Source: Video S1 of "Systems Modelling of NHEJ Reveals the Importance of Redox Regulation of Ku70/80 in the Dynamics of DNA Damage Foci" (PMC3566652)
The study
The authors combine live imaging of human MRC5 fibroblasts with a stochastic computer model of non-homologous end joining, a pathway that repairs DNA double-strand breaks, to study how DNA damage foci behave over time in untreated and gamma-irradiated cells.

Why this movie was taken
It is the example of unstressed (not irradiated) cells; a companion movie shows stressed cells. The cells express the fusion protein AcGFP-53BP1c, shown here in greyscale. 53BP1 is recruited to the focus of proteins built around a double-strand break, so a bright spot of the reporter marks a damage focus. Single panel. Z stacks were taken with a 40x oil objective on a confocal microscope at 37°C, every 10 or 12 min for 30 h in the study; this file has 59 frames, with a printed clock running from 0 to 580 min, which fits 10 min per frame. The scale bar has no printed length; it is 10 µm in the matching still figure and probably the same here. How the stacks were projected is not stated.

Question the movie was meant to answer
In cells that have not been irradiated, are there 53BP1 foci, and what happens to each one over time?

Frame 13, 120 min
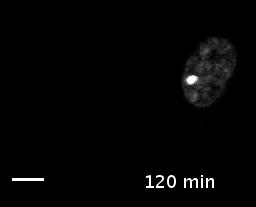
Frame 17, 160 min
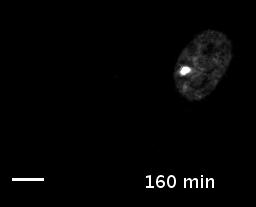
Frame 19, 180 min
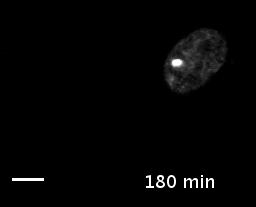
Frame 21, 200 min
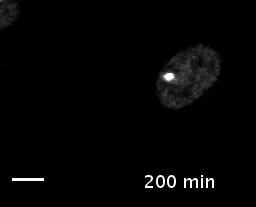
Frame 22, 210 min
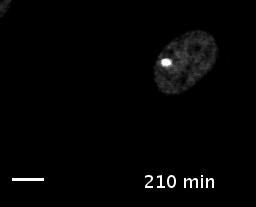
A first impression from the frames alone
53BP1 gathers, fades and gathers again at the same chromatin site, so one lesion might be scored as two foci. Seen: a weak accumulation appears at 90 min, persists with dips to 180 min, and is lost in the pool from about 200 to 310 min. A distinct focus then builds from 320-340 min in the same position relative to the main focus, within about half a micrometre if the bar is 10 µm. It stays bright for about three hours and by 580 min fades to about the strength of the first episode. Known: a focus reports chromatin marks, not broken ends. Inference: one unrepaired lesion may lose and regain binding marks, or be reprocessed after failed end joining; alternatively a fragile locus breaks twice. The authors' arrow marks only the later appearance, so the early phase may fall below their scoring threshold. If this is common, lifetimes would be underestimated and focus counts overestimated, which matters for fitting a stochastic repair model. A change in depth remains the main alternative.

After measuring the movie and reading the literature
Damage spot returns near same place after two hours
In one untreated human cell nucleus, a faint DNA-damage spot appears, fades from the image for about two hours, and then a much brighter spot grows within about 0.5 to 1.6 micrometres of the same place; whether it is the same damage cannot be told from this movie.

A 53BP1 focus marks modified chromatin around a break, so its loss need not mean that the break is mended. The first reader proposed that one site in an unirradiated nucleus gathered the reporter twice. The decisive tests, 3D signal through the gap and a tagged locus, cannot be run on this file, and a foci-blind position test came out against exact identity.

What is seen, at 1 site in 1 nucleus: from 90 to 180 min the site is the brightest spot other than the main focus in 9 of 10 frames. From 190 to 290 min it cannot be told from pool texture. Adding the first-episode spot to 200-290 min frames makes it detectable in 10 of 10, and at half strength in 7 of 10, so the drop in projected signal is real. A focus returns from about 300-320 min, reaches over three times the first contrast, and weakens by 580 min.

Position is less secure. Relative to the main focus the episodes differ by 0.5-0.95 µm. Registration blind to foci gives 1.4-1.6 µm, whereas a continuously visible focus stays within 0.25-0.36 µm of itself; but that registration also shifts the main focus by 0.8-1.2 µm, so deformation or rotation error contributes. Same neighbourhood, yes; same locus, not shown. Random placement within 1.5 µm has a 2.8-4.6% chance.

Depth remains open. Pool and main focus do not fall at the loss, but the main focus is clipped, the nucleus turned about 20 degrees just before, and the pool near the site dips about 10-15% during the gap. I put real loss and regain in one neighbourhood at about 50%, tilt at 30%, independent nearby lesions at 18%.

Generality is weak. At a loose threshold 2 of 3 off-main sites in this nucleus recur, at a stricter one 1 of 2. The stressed movie gives one weak case of 22 sites.

The source paper already reports foci that vanish and reappear at the same position, explains this by dismantling and reforming at a persistent break, plots it in Figure 5, and merges gaps up to 24 min. Its Figure 3A shows this nucleus without remark on the site. What is left is one longer interval, about 100-130 min, preceded by a faint phase with no arrow. Whether the authors scored that phase is unknown, so bias in their counts is only possible. PMC4479605 describes repair domains that would also fit. This is a longer-gap case of a known behaviour, with cause untested, worth checking in the original stacks.

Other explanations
(1) Local depth change or tilt, about 30%: site about 2 µm from the nuclear edge; nucleus turned from -26 to -49 degrees over 150-200 min; local pool dips about 10-15% in the gap, within about 1-2 SD. Against: pool median and the (clipped) main focus do not fall at the loss; a maximum projection of a complete stack would keep the spot. Not excluded. (2) Two independent lesions close together or in one repair domain, about 18%: 1.4-1.6 µm foci-blind separation; published domains are 7.5-11 µm2, roughly 3 µm across. Against: 2.8-4.6% chance for a purely random position, which does not count against clustering in a domain. (3) First episode is pool texture or compression noise, about 2%: brightest in 9 of 10 frames, no other off-site peak above 1.15 then. (4) Fragment of the main focus or reporter competition: main focus falls from about 14,000 to 8,000 as the site brightens, then recovers to about 14,500 at 470 min with the site still bright; no moving fragment seen. It may explain the main-focus dip, not the first episode.

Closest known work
Nearest: PMC3566652 (the source, passages opened): same, foci vanish and reform at the same position. Left as new: one probable return after 100-130 min, beyond the 24-min rule, with a faint unmarked first phase. PMC4479605 (passages opened): registered 53BP1 foci form, merge and resolve in limited domains in MCF10A; no hour-scale single-site return in the passages read. PMC7555951 (passages opened): 53BP1-GFP tracks not allowed a gap, so a returning focus would start a new track. PMC12664897 (abstract only): response followed at an endogenous locus by induced break and labelling. PMC2835567 (tried, not available).

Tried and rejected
Rejected as causes: general bleaching (pool steady at the loss), missed detection in the gap (injection), pool texture for the first episode (spatial null). Not upheld: co-location within half a micrometre (foci-blind 1.4-1.6 µm); my own earlier '2 of 2 arrowed foci had a precursor', narrowed because the edge precursor fails the stricter threshold and a third weak site did not return. Repeat in S2: 1 weak of 22. Searches found no hour-scale return of a focus; this is not proof of absence.

